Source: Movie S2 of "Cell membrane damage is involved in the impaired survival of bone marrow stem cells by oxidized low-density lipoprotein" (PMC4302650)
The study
The authors culture rat bone marrow multipotent adult progenitor cells (MAPCs) with oxidized low-density lipoprotein (ox-LDL), a lipoprotein found in human blood, and test its effects on the cells, with or without NAC or the membrane repair protein rhMG53.

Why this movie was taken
It is the ox-LDL condition (10 µg/ml, 24 h before imaging) of a live dye assay; other movies show PBS control, ox-LDL plus NAC and ox-LDL plus rhMG53. Cells were rinsed in Tyrode's solution and mixed with FM1-43 (green), a membrane-impermeable dye that fluoresces when bound to cellular lipids and is used to report plasma membrane integrity. Single-panel confocal view, 100 frames, 4.1 s apart (about 6.8 min), starting immediately after mixing with dye. No scale bar or clock is visible in the frames.

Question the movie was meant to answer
How is FM1-43 fluorescence distributed in ox-LDL-treated cells, and does it change over the recording?

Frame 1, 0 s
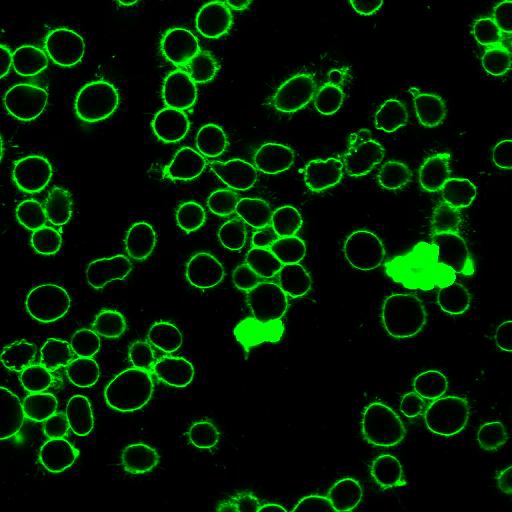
These rat bone marrow progenitor cells are rounded, lying singly or in small clusters, and each is enclosed by a lipid bilayer that separates cytoplasm from saline. FM1-43 partitions into the outer leaflet and fluoresces there, but its charged head group keeps it from crossing an intact bilayer. It can reach the interior slowly, on membrane taken up by endocytosis, or quickly, through a breach that exposes the abundant internal membranes of ER, mitochondria and nuclear envelope. In other cells, tears are normally resealed within seconds to minutes by calcium-triggered vesicle fusion, with MG53 helping to bring vesicles to the site. The experiment asks whether a day in ox-LDL, which can oxidatively damage lipids, leaves membranes leaky.

At the start, nearly all cells still exclude the dye: FM1-43 marks a thin, continuous rim around a dark interior. Fine surface projections and a few ruffled or blebbed outlines suggest active or stressed cortex, though blebbing alone does not prove a leak. The faint haze inside a few cells may be membrane grazed by the optical section. Two compact masses, by contrast, are already filled to saturation; they are probably cells or clumps permeabilized before recording began, although lipid-rich debris is possible. Intact-looking cells touch them, so damage is so far confined to a minority.

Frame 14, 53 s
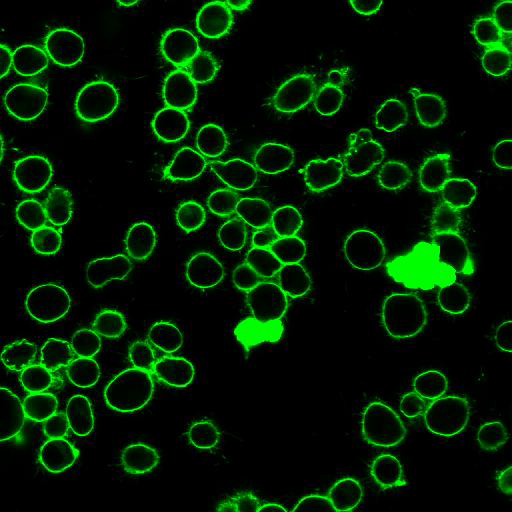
Dye is beginning to reach the interior of a few cells, while most membranes still hold as a barrier. In the lowest cell of the three-cell cluster at the left, a faint internal haze appears by about 25 s and strengthens through 53 s, sparing a dark patch that may be the nucleus. A lone cell beside the central cluster and the cell at the top of the upper chain fill almost as fast, each a little more than doubling its interior signal by 53 s; a cell at the top of the lower-left group hazes more weakly. Most neighbours keep dark interiors and sharp rims, which argues against a general focus shift.

The haze looks diffuse rather than punctate, so FM1-43 is probably leaking slowly onto internal membranes through small defects or permeant channels; early endocytosis remains possible. Rims stay continuous, and the signal is far below that of the saturated masses, so these cells have not ruptured wholesale. The larger mass loses its last dim central patch within seconds, consistent with already exposed lipid still binding dye.

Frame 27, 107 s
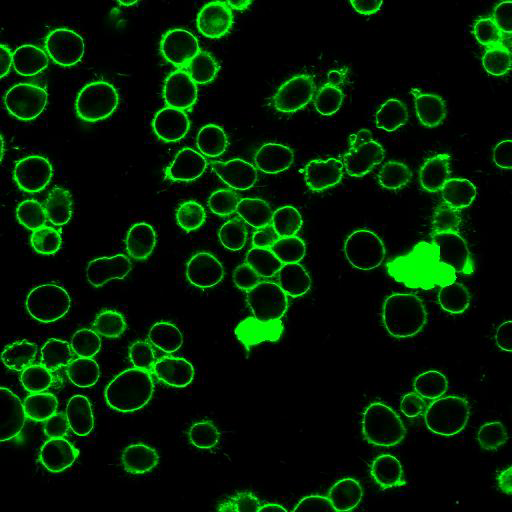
FM1-43 keeps accumulating inside the leaky cells, and more cells join them. In the lowest cell of the left three-cell cluster, the cytoplasm brightens steadily around a sharply bounded dark area, probably the nucleus, since dye would load ER and other cytoplasmic membranes while finding little lipid inside it. The lone cell beside the central cluster follows the same course. The cell at the top of the upper chain is now at least as loaded as either, with a denser patch inside its haze. A cell cut by the lower-right edge and another cut by the bottom edge also fill broadly. The small cell of the lower-right trio fills weakly while its two larger partners stay dark.

The rise is gradual, without an abrupt jump, and shows no sign of levelling off. Continued entry through small, poorly resealed defects fits best, although uptake by endocytosis could contribute. Cells touching the saturated masses still exclude most of the dye, so leakiness seems to depend on each cell's own membrane rather than spreading by contact.

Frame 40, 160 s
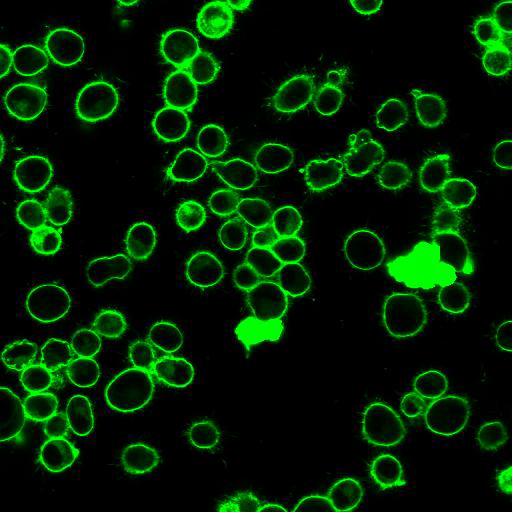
The leaky cells are still taking up FM1-43, and the gap between them and their neighbours is widening. In the lowest cell of the left three-cell cluster, cytoplasmic signal now approaches that of the rim, while the probable nucleus stays sharply excluded. The lone cell beside the central cluster and the cell at the top of the upper chain have gone from haze to uneven, patchy labelling, beside a darker area in the latter. Dye is probably loading dense perinuclear membranes such as ER or Golgi. A recycling endosome cluster could also look like this, but endocytosis alone would less readily label so much of the cytoplasm this quickly.

Between about 120 and 150 s rims, interiors and saturated masses all dim and recover together, so the apparent pause and catch-up there come from imaging rather than from resealing. Continued brightening across it suggests the entry route has not effectively resealed. These cells keep their shape and continuous rims, so the defects are probably small. About one cell in five now has an interior above a third of the starting rim signal, so marked leakage is still confined to a minority. The typical interior has nevertheless more than doubled since the start, so slow entry is already becoming general.

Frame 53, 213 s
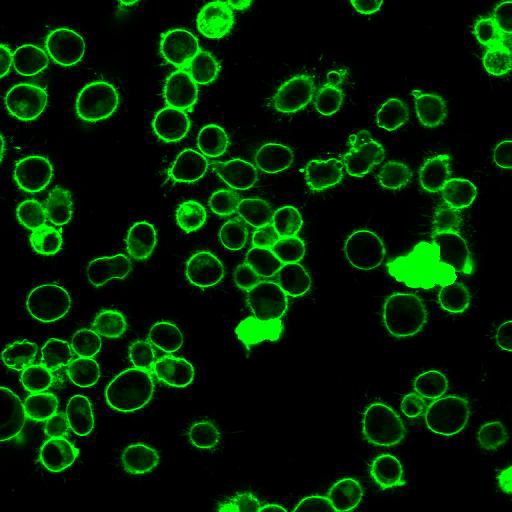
FM1-43 is still entering the leaky cells, more than three minutes into the recording. The cell at the top of the upper chain is now the most heavily loaded of the whole cells, with much of its cytoplasm at the display ceiling. In the lowest cell of the left three-cell cluster, the cytoplasm nearly matches the rim, leaving the probable nucleus as a sharp dark hole. The lone cell beside the central cluster brightens gradually around a dense spot, probably packed perinuclear membrane. The cells cut by the lower-right and bottom edges are now nearly or wholly filled with bright signal. Gains continue wherever the signal is still below saturation, so effective resealing is not evident, but a plateau in the brightest cytoplasm could not be recognised.

A second, weaker pattern is clearer: many other cells, including one at the upper right of the central cluster, carry a faint cytoplasmic crescent or patch beside a dark, off-centre region that is probably nucleus. About a third of cells now have an interior above a third of the starting rim signal. Dye entry therefore looks graded rather than all-or-none. In the weak cells, ordinary endocytosis could explain the signal as well as a minor leak. Blebbed cells load no more than average, so an irregular cortex does not predict strong dye entry here.

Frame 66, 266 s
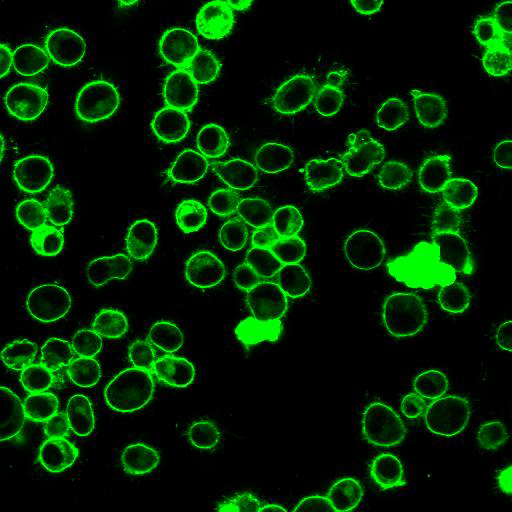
FM1-43 continues to load the leaky cells, with no sign that they have effectively resealed. In the lowest cell of the left three-cell cluster, most of the cytoplasm is now as bright as the rim, while the probable nucleus remains dark. That contrast suggests its envelope and the scarcity of lipid within still shape where dye fluoresces, even with the plasma membrane leaking. The cytoplasm of this cell and of the cell at the top of the upper chain is at or near display saturation, so a later plateau there could not be read as repair. The lone cell beside the central cluster brightens more slowly, and its nucleus becomes distinct as the surrounding membranes fill. It and the lowest cell of the left cluster are about 5% wider than at the start, possibly early swelling as ions and water enter.

The cell just below the upper chain shows a clearer one-sided cytoplasmic crescent around its dark, off-centre nucleus, and similar crescents are appearing in many cells. The typical interior signal has more than tripled since the start, so dye entry is now widespread though uneven. These modest gains could be slow leaks or endocytosis. No dark cell fills abruptly; the interval deepens existing differences while the whole population drifts upward.

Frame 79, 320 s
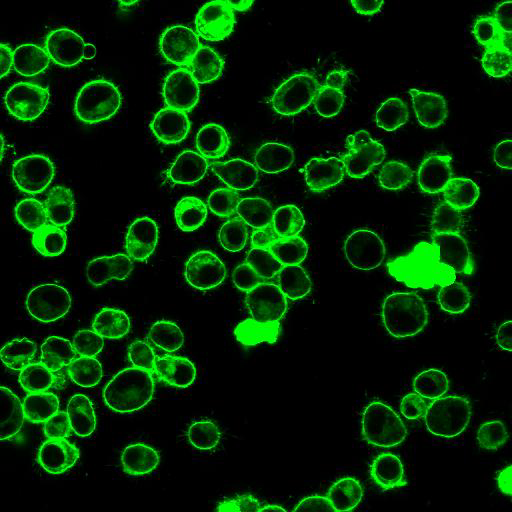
A cell at the upper left, touching its neighbour, puts out a smooth, round bleb. It starts as a small bump at about 291–295 s, is a distinct sphere by 303 s, and by 320 s is nearly 40% as wide as its parent. In other cells, blebs form within seconds where membrane detaches from the actin cortex and cytoplasmic pressure inflates it; that probably happened here, since steady growth from a bump argues against a bleb moving into the optical section. FM1-43 marks the bleb's thin rim and its lumen looks dark. That does not prove a dye barrier, because dye needs lipid to fluoresce and a bleb filled with organelle-poor cytosol would look dark either way. The parent is not dye-free: its cytoplasm forms a labelled crescent on the far side of a dark nucleus that lies next to the bleb.

The leaky cells keep loading dye. The lone cell beside the central cluster now has broadly bright cytoplasm around a well-defined dark area, probably the nucleus, so it is approaching the pattern reached earlier by the lowest cell of the left three-cell cluster. That convergence suggests similar leaks at different rates or onset times, with no visible sign of effective resealing. About half of all cells now have an interior above a third of the starting rim signal, and many are beginning to widen.

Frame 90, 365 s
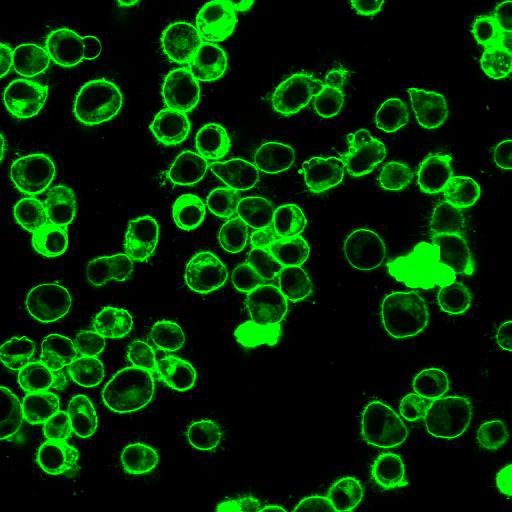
The bleb on the upper-left cell keeps inflating, widening by about half since 320 s to more than half its parent's width, with no retraction. Blebs elsewhere usually stop expanding within 10–30 s and are pulled back over one to two minutes once an actin cortex reforms inside (PMC4632591). This one has grown for about 70 s, so its cortex is probably failing to rebuild or pressure is staying high. FM1-43 outlines only a thin rim; the dark lumen shows little labelled lipid inside, which does not by itself exclude a leak. The parent hardly changes width and its cytoplasmic crescent brightens. Other cortices are giving way too: the upper cell joined to the peanut-shaped cell becomes lobed and speckled, and a faint bulge appears on the lowest cell of the lower-left group.

The lone cell beside the central cluster now has nearly saturated cytoplasm around its sharply dark nucleus, matching the lowest cell of the left three-cell cluster. The cell just below the upper chain deepens its crescent, and the second cell of that chain gains patchy perinuclear signal. About two-thirds of cells now have an interior above a third of the starting rim signal. Many are also widening, as expected if leaks admit ions and water. These gradual rises fit continuing slow leaks, although endocytosis could explain the weaker ones. No cell visibly clears or ruptures.

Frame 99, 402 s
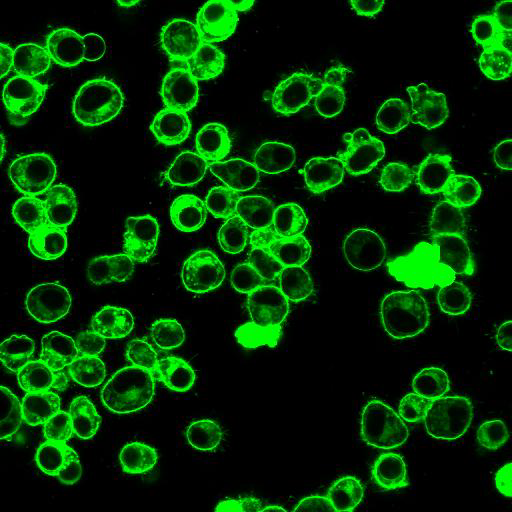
The cells are swelling and several push membrane off their cortex. Median cell width is about 9% greater than at 213 s, and the two strongly loaded cells, in the left three-cell cluster and beside the central cluster, are roughly a fifth wider than at the start. Leaks that let in ions and water would do this, so dye entry and loss of volume control probably share a cause. The upper-left bleb is still enlarging, though more slowly, while its parent has not widened; its excess volume may be going into the bleb.

Blebbing spreads. The left-edge cell below that pair gains a faint bulge on its lower side from about 370 s, and the bulge on the lowest cell of the lower-left group becomes a rounded bleb by about 394 s. The pointed cell at the upper right loses its smooth corner and becomes lobed from about 381 s. Probably their actin cortex is weakening or yielding to rising pressure, although movement into the focal plane could reveal some bulges. These late blebbing cells carry clear cytoplasmic dye, so blebbing now accompanies entry rather than standing apart from it.

Cytoplasmic labelling persists around nuclei with no sign of clearing. Cells keep their rims, but about four in five now have an interior above a third of the starting rim signal, so appreciable entry has become the rule and only near-saturated filling remains a minority state.

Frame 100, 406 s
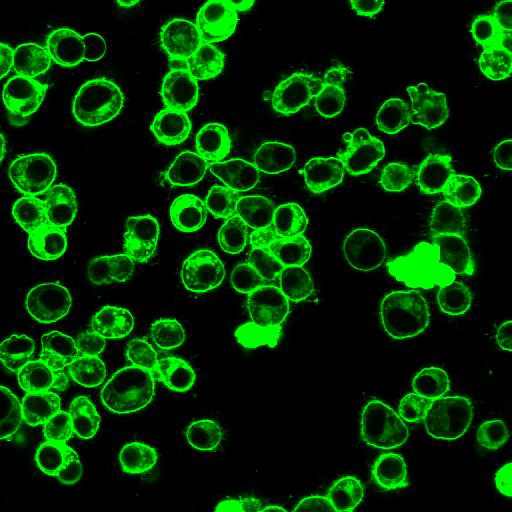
The cells hardly change shape over these last four seconds, yet the interior signal still edges upward in nearly all of them. FM1-43 is therefore still entering at the end of the recording. The most heavily loaded cells keep near-saturated cytoplasm, and the upper-left bleb stays inflated with a dark lumen.

In the final state, most cells carry appreciable cytoplasmic FM1-43, often as crescents or bright spots beside the nucleus, and in about half the mean interior signal exceeds half the starting rim signal. The spots suggest endosomes or other vesicles, whereas broad filling around a nucleus better fits a leak onto internal membranes; many cells show both. The nuclei of the two strongly loaded cells are not wholly empty either; each holds a faint patch, perhaps a nucleolus or a fold of nuclear envelope.

Dye entry is therefore graded, progressive and general, consistent with membranes weakened to different degrees. Attributing it to ox-LDL rests on comparison with the PBS control, since handling and normal uptake also contribute.

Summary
The plasma membrane of each progenitor cell keeps FM1-43 in its outer leaflet. Dye reaches internal membranes through defects or, more slowly, by endocytosis. At 0 s nearly all cells show only a labelled rim, apart from two saturated masses that were probably permeabilized beforehand. From about 25 s a few cells load progressively: the lowest cell of the left three-cell cluster, the lone cell beside the central cluster and the top of the upper chain. Cells cut by the lower-right and bottom edges follow and are nearly or wholly filled by about 213–266 s. Most heavily loaded cells spare the probable nucleus, as expected of a dye that needs lipid to fluoresce. Entry then spreads: the share of traced cells with an interior above a third of the starting rim signal rises from none at 0 s to a fifth at 160 s, about half at 320 s and four-fifths at 402 s. A few, such as the large cell beside the larger mass, stay nearly dark. Cells also swell, with median width about 9% greater at 402 s than at 213 s. New blebs appear from about 291 s and become more common by 402 s. No cell visibly clears its dye or fills abruptly, so loading was gradual and unequal but eventually general.

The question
Answered for this field. FM1-43 is almost entirely at the plasma membrane at 0 s, enters a minority of cells by 107–160 s, fills the cytoplasm of several around a dark nucleus by 266 s, and reaches most cells to an appreciable degree by 402 s. Sustained, broad filling together with swelling fits compromised membranes without effective resealing, although saturation hides any late plateau in the brightest cells. The companion movies support an ox-LDL effect: at the end, about 8% of traced cells in PBS and 7% with rhMG53 pass the same brightness level, against 81% here, and neither control population swells noticeably. The ox-LDL plus NAC movie loads (61%) and swells much as this one does, so NAC gave little visible protection. A later study of the same cells also found that NAC did not reduce dye entry after ox-LDL whereas rhMG53 did (PMC6933383). These are single fields, and slow leak cannot be separated from endocytosis in weakly labelled cells. The NAC movie is a different recording, which supports assigning this one to ox-LDL alone.

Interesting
Touching cells differ greatly in dye entry: the lowest cell of the left cluster fills well before its partners. Lipoprotein uptake, lipid damage or repair capacity may vary between cells. I am confident of the difference, not its cause. Imaging labelled ox-LDL and a lipid-peroxidation probe in the same cells would test this.

Swelling and blebbing come with dye entry. The upper-left bleb (from about 291 s) grows for nearly two minutes to about two-thirds of its parent's width without retracting, while the parent itself does not widen. Its lumen is dark, but organelle-poor cytosol would look dark even if dye had entered, and the parent's cytoplasm is labelled. Other late blebbing cells, such as the left-edge cell, are clearly loaded. Small leaks may let in ions and water, raising pressure on a weakened cortex. Confidence is moderate. Tracking actin, calcium, volume and FM1-43 together, and adding an impermeant osmolyte, would test this.

Some cells, including the lowest of the upper-right cluster, develop discrete bright spots on top of diffuse filling, there from about 190–213 s and clearly by 266 s. These could be endosomes, perhaps membrane retrieved during repair. Confidence is low to moderate. Cooling, a dynamin inhibitor or an endosomal marker would test it.

